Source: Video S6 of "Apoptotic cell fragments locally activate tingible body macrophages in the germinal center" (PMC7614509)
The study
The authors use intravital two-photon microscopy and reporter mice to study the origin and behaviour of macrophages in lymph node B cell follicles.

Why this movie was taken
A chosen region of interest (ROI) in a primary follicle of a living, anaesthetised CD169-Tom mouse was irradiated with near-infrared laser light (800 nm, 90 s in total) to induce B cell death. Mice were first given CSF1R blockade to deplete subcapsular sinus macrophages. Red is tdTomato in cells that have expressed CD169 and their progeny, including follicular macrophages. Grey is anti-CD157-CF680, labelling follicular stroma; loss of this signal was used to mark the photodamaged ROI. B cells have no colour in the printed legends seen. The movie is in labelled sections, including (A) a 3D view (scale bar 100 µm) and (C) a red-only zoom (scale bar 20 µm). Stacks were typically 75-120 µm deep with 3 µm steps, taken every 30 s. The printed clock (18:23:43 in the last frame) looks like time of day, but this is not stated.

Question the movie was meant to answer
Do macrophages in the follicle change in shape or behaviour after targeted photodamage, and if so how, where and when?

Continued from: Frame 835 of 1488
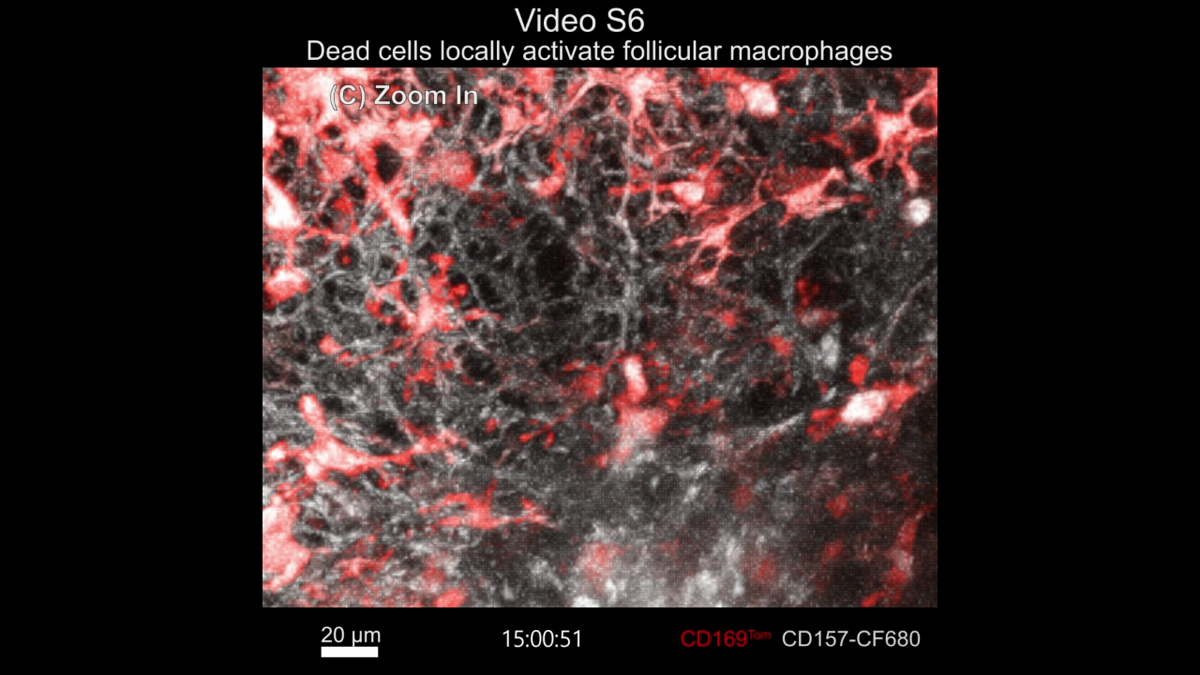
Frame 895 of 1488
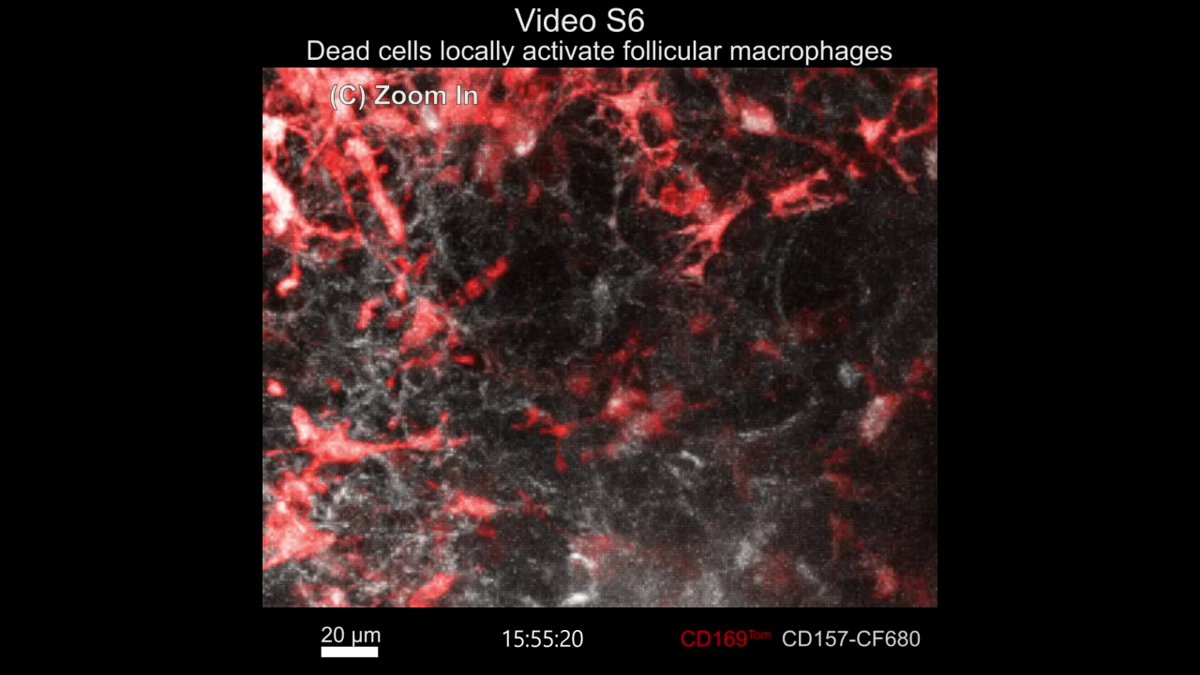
The lesion appears at the start of this interval. Between the images stamped 15:00 and 15:03, CD157 in the ROI falls in one step from about 0.57 to 0.42 of its surroundings, while the surrounding mesh gets no dimmer. That is the abrupt, local stromal loss expected of laser damage. The broader dimming from about 15:20, strongest after 15:39, again fits lost depth.

The star-shaped macrophage now shows the first signs of directed probing in this view. Its body barely moves, but at 15:03–15:06 a thin arm of about 20 µm already points into the pocket, although a change of depth across the gap could have exposed it. Its knobbly pocket-facing arms rearrange from 15:08. A small tdTomato-positive piece lies inside the pocket at 15:30 and is gone by 15:39, when rounded lobes gather on the cell's pocket side. In the last image a beaded arm, about 25 µm long, reaches into the pocket. Its stamp of 15:55 is probably too late, because the tissue still looks as it did at 15:44, before refocusing. The arm is probably actin-driven extension toward corpses or debris, although a separate motile cell or fragment remains possible.

Beside the far-side branched cells, rounded, then ring-like tdTomato profiles appear in the later images. They could be macrophages wrapping neighbours, but engulfment isn't resolved. Most other bordering cells hold position.

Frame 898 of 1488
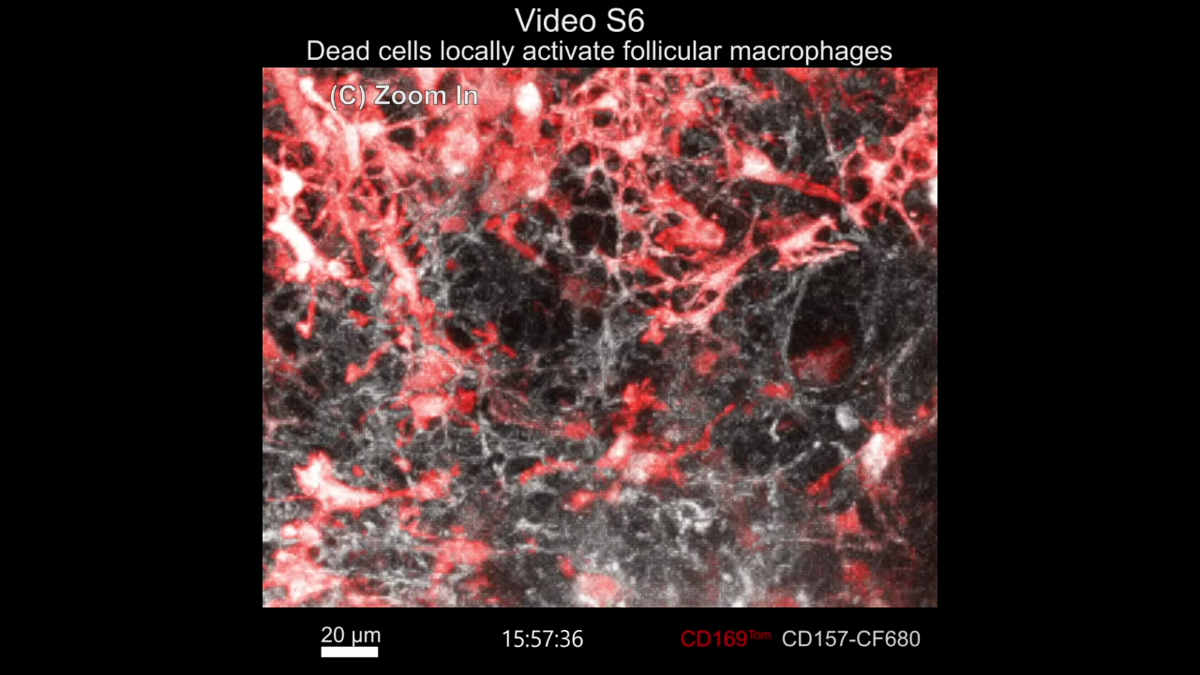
The tissue has mostly been brought back into view here, with little macrophage behaviour that can be called new. CD157 mesh and tdTomato-positive cells sharpen together, far from the lesion as well as near it, and the structures shift the same way by roughly 15 µm. The clock advances only about two minutes, but the earlier image probably dates from before the ten-minute imaging pause. This is therefore the same refocusing as in the wide view, too widespread for regrowth or recruitment.

The recovered depth shows the far-side macrophages as a lattice of fine processes around dark, roughly 10 µm spaces, probably unlabelled lymphocytes. Such a network would keep them in contact with many neighbours at once, but part of it may be strands overlapping in depth. The ring-like profiles have become a solid body, so I'd now count them as weaker evidence for wrapping.

Beside the pocket, the beaded arm is replaced by shorter lobes, from retraction or the changed depth. A thin tdTomato-positive process now slants from the pocket's upper border into it. It may be inward probing, or a process uncovered by refocusing. The pocket stays darker than its surroundings, so local stromal loss holds up, and infiltration still isn't evident.

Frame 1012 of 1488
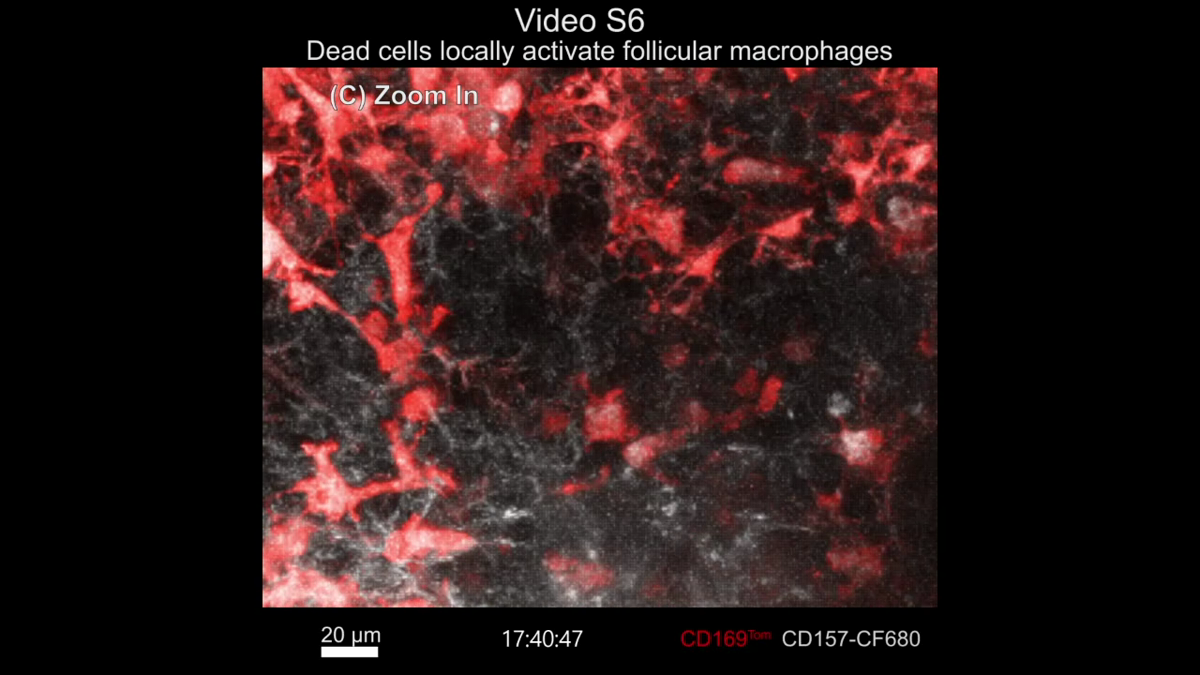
Macrophages on the lesion's margin-facing border now reshape into a larger, linked structure. From the star-shaped cell's position, a smooth trunk is evident by 16:11. It sprouts knobbly lobes by 16:27, forks at its upper end near 17:11, looks thick and smooth at 17:27, then is slim and forked again by 17:40. Such cycling probably reflects actin-driven extension and retraction, not steady swelling.

A neighbouring margin-side cell also joins in. An elongated body appears beside it at 17:11 and a thin process reaches the trunk's base by 17:27, thickening into a bridge by 17:40. This is probably directed outgrowth or a short migration toward damage signals. The link forms while the deep mesh is still visible, so I discounted the wide view's chain too strongly.

Processes also enter the pocket itself, one side after another. From the upper border, a thin process with a swollen, bent tip reaches in near 16:13 and is nearly gone by 16:27, while nearby cells stay visible. On the far side, tdTomato-positive material in line with the branched cells lies in the pocket from about 17:00 to 17:20 and then draws back. These are probably transient probes rather than infiltrating cells. The far-side lattice persists until it dims with CD157 at 17:40, so that loss is probably depth. Engulfment remains unseen.

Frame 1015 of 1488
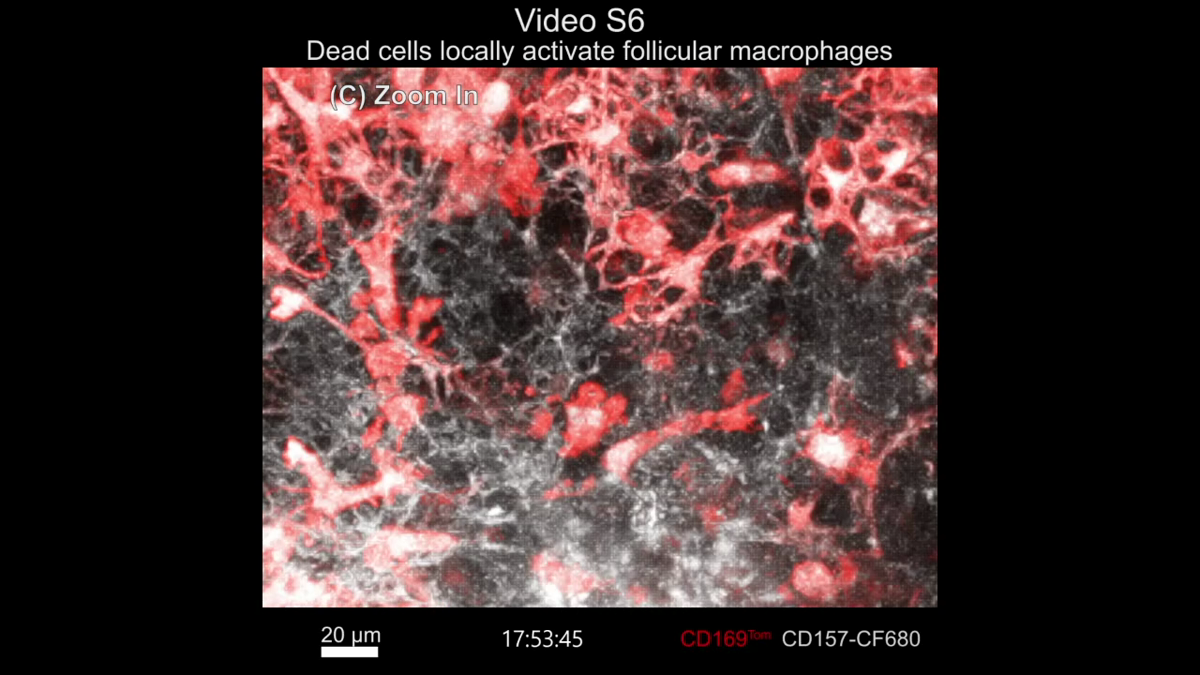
Macrophages beside the pocket keep their linked border structure and now show lobes facing the lesion, although much of this interval is again restored depth: CD157 and deep tdTomato-positive cells recover everywhere across a 13-minute clock jump. The margin-side bridge and trunk persist, and the small stub on the trunk's pocket side has become a fan of lobes about 10 µm across. Because the trunk was already in view, this is probably real outgrowth.

Toward the dense CD157 zone, the compact, square cell now carries several rounded lobes, one faintly ring-like. These could be phagocytic cups around lymphocyte-sized corpses, but neighbouring cells or newly revealed parts would look similar. The elongated cell beside it now appears continuous with a forked tip, which may be depth.

The far-side lattice returns around dark, cell-sized spaces, confirming that it hadn't retracted. Fine CD157 strands also cross parts of the pocket, so the gap stands out less than it did just after the damage. Strands at other depths may be showing through, or stroma may be spreading back into the space; this view can't separate them. The core still lacks a macrophage cluster.

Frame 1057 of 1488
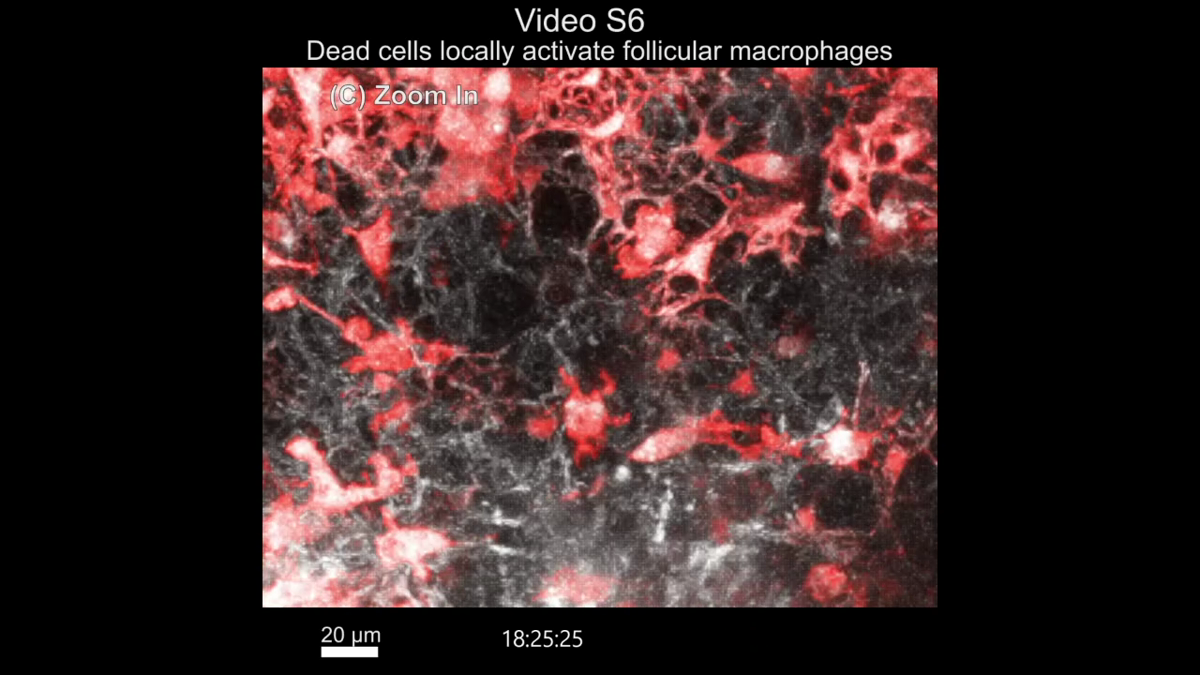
Macrophages around the lesion now keep remaking their processes over minutes while most cell bodies hold place, as expected of active probing. The margin-side trunk loses its fan by about 18:00, shortens to a tapered wedge, and separates from its base, so it may have been two cells in contact. The base keeps its bridge to the margin-side neighbour at first and extends a thick arm along the pocket by 18:00, which is longest near 18:05–18:09 and shortens again by 18:25.

Toward the dense CD157 zone, the compact cell's rounded lobes become pointed arms by 18:05, two of them facing the pocket at 18:25. That weakens my phagocytic-cup reading. The elongated cell forks at 18:05, then redirects toward a neighbouring labelled cell, apparently away from the core, so probing isn't uniformly lesion-directed.

At the far side, a ring-like profile beside the lattice disappears by 18:09 as the adjacent rounded body enlarges, through merging lobes or cell movement. These changes precede the modest late CD157 dimming, so depth alone doesn't explain them. The core stays empty and engulfment unproven.

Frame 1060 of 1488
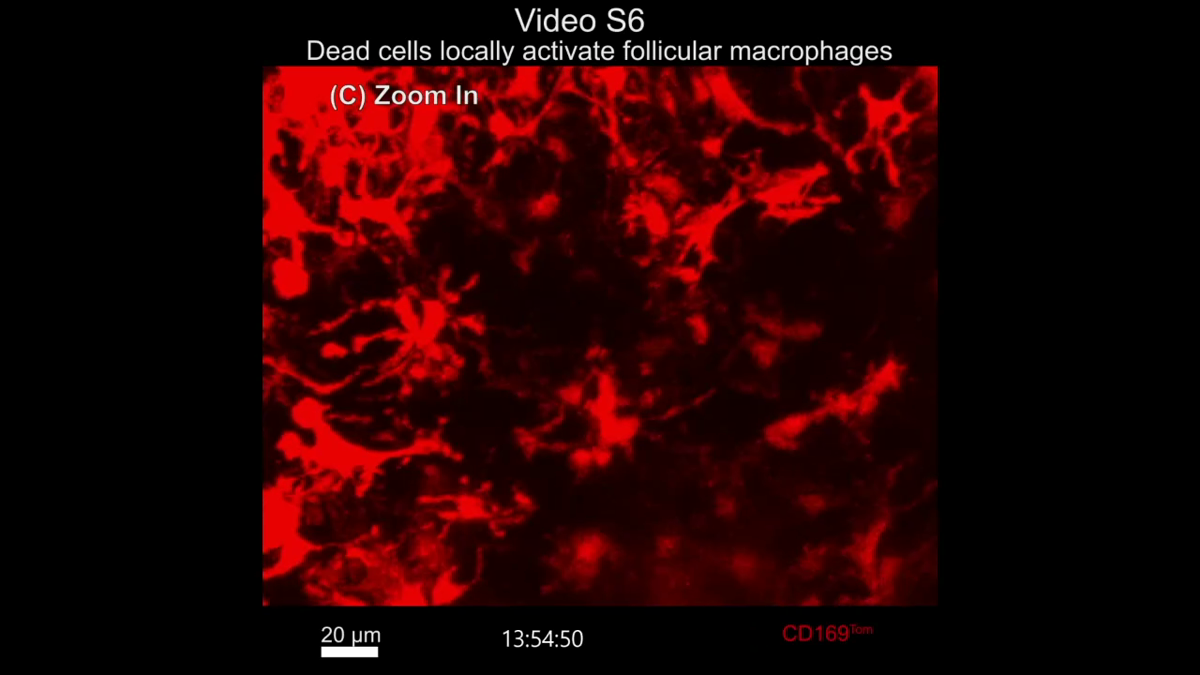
The movie has returned to its start at 13:54, with tdTomato alone, so the change from 18:25 isn't a reversal of the response. This is the earliest view so far, before the ROI was marked, and is probably close to baseline.

Macrophages here are already richly branched. The star-shaped cell bears slender, often knob-tipped arms, some about 35 µm long, mostly pointing away from the future pocket. I'd therefore correct my earlier reading: long, beaded arms aren't themselves a sign of activation, and only a lasting shift toward the lesion would be. The pocket's core is already nearly free of tdTomato, so its emptiness reflects the initial macrophage spacing rather than loss.

Toward the dense CD157 zone, the probable counterpart of the compact cell has several arms and a thin process over 20 µm long. Its later compact form could reflect process retraction during activation, but depth, display contrast and uncertain cell identity across more than four hours prevent a firm comparison.

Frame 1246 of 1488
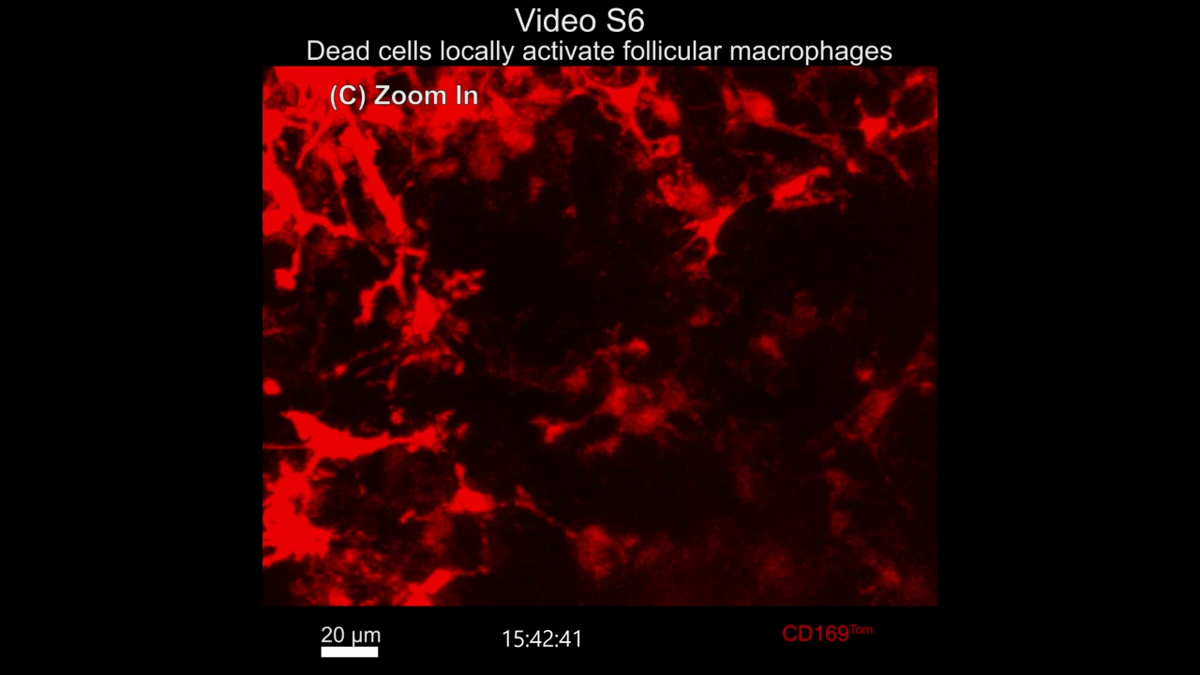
Macrophages around the lesion keep remodelling on both sides of the laser exposure, with at most a modest lean toward it in the star-shaped cell. This cell carries knobbly pocket-facing arms at 14:12, before the ROI is marked, so those arms alone weren't the sign of directed probing I took them for. From 15:02, the first view after the gap, arm tips on its pocket side mostly reach about 25–35 µm from its body's centre, against about 20 µm from 14:10 to 14:24. Reaches near 30 µm occurred around 14:05, however. Its outline turns over slightly faster than before, but so does that of a cell far from the ROI, so general local activation isn't shown.

By 15:42 the cell keeps a lobed arm at the pocket's edge and others reaching the tip of a smooth, elongated margin-side body. That body was already in place by 14:12, so the linked structure probably arises partly by contact between existing cells.

The far-side cell appears spread into a fan from 15:02, then looks slim again as much of the tissue dims by 15:42. A lacy tdTomato network just beyond the ROI disappears in the same step in which the fan appears. The imaged depth changed there too, so injury, withdrawal and refocusing can't be told apart. Engulfment remains unseen.

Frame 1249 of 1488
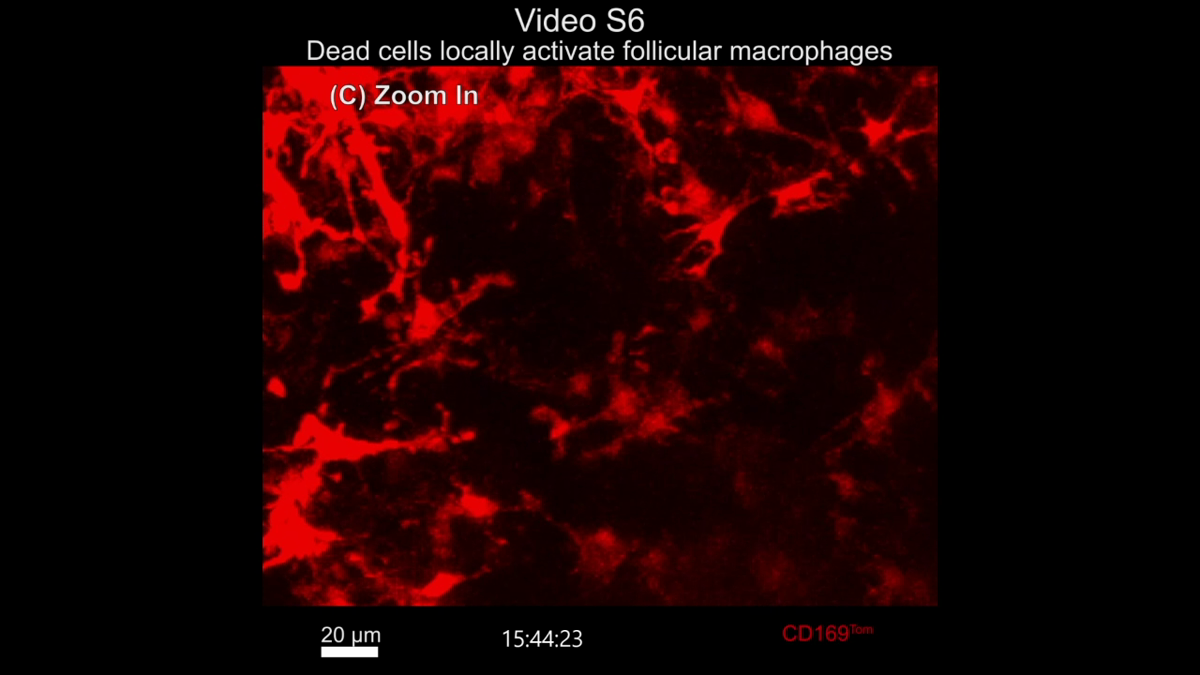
The star-shaped macrophage pushes its pocket-facing arm further toward the lesion while its body stays in place. At 15:42 the arm ends in a broken, lobed tip. By 15:44 it is a nearly continuous process almost 30 µm long, about 10 µm beyond the earlier tip. Growth this fast probably reflects actin-driven protrusion. Its ladder-like base could be a thin folded sheet or several fine strands lying together. Baseline arms were as long but mostly pointed away, so direction rather than length makes this the stronger evidence for lesion-directed probing.

The same cell's outward processes also rearrange, and the nearby margin-side elongated cell's end splits into beads, so remodelling isn't purely directional. Across the pocket, a branched macrophage opens into several prongs around a small dark space; this may be probing, but its neighbours sharpen too, so depth could contribute. The core remains unfilled, and no engulfment is resolved.

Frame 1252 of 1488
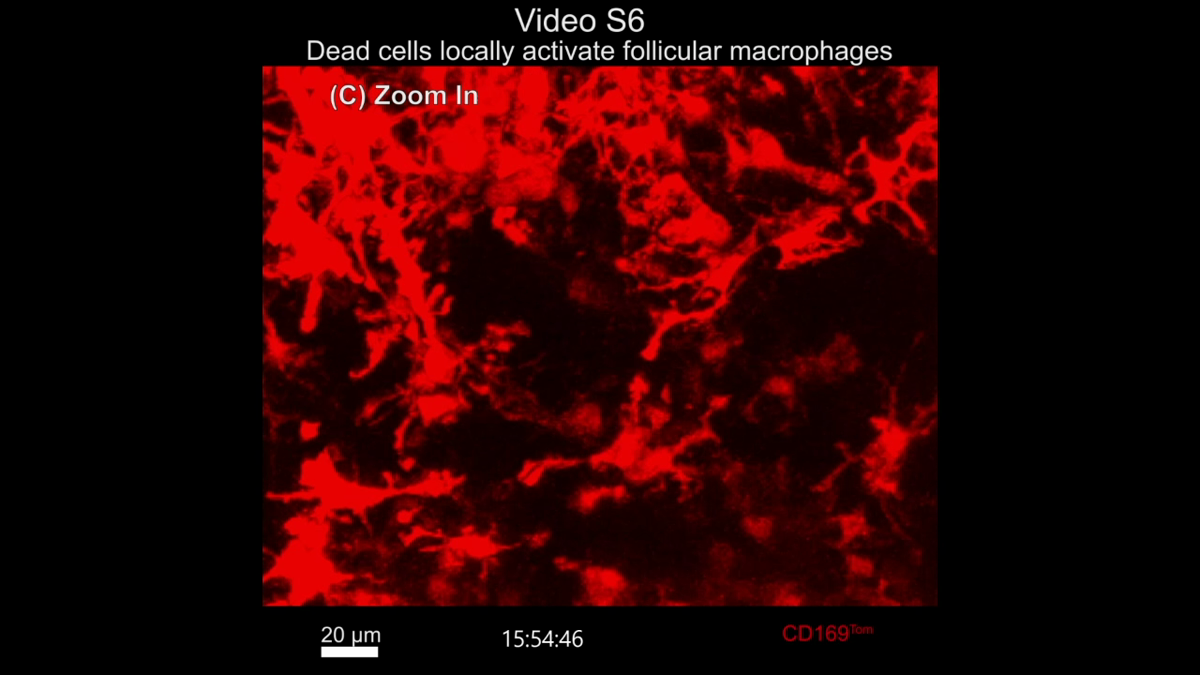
Macrophages on two sides of the pocket now hold processes along its border, although refocusing probably revealed part of this structure. The clock jumps about 10 minutes while tdTomato-positive cells sharpen and shift together, so the general brightening isn't activation.

The star-shaped cell's pocket-facing arm keeps its roughly 30 µm reach, but its smooth shaft gives way to clustered lobes. The directed extension therefore persists as the process remodels, perhaps through actin-driven ruffling against debris. The separate-looking body beneath it could be a second cell or a deeper part of this one.

Across the pocket, the branched macrophage has an arm about 25 µm beyond its earlier prongs, approaching an upward process of another bordering cell, probably the one toward the dense CD157 zone. This is a candidate for rapid protrusion, at roughly 2–3 µm per minute if it grew during the gap, but an already-present deeper arm would look the same. The latter cell also shows a long arm running away from the pocket, so remodelling isn't uniformly lesion-directed. The core remains largely free of macrophages, and engulfment is unresolved.

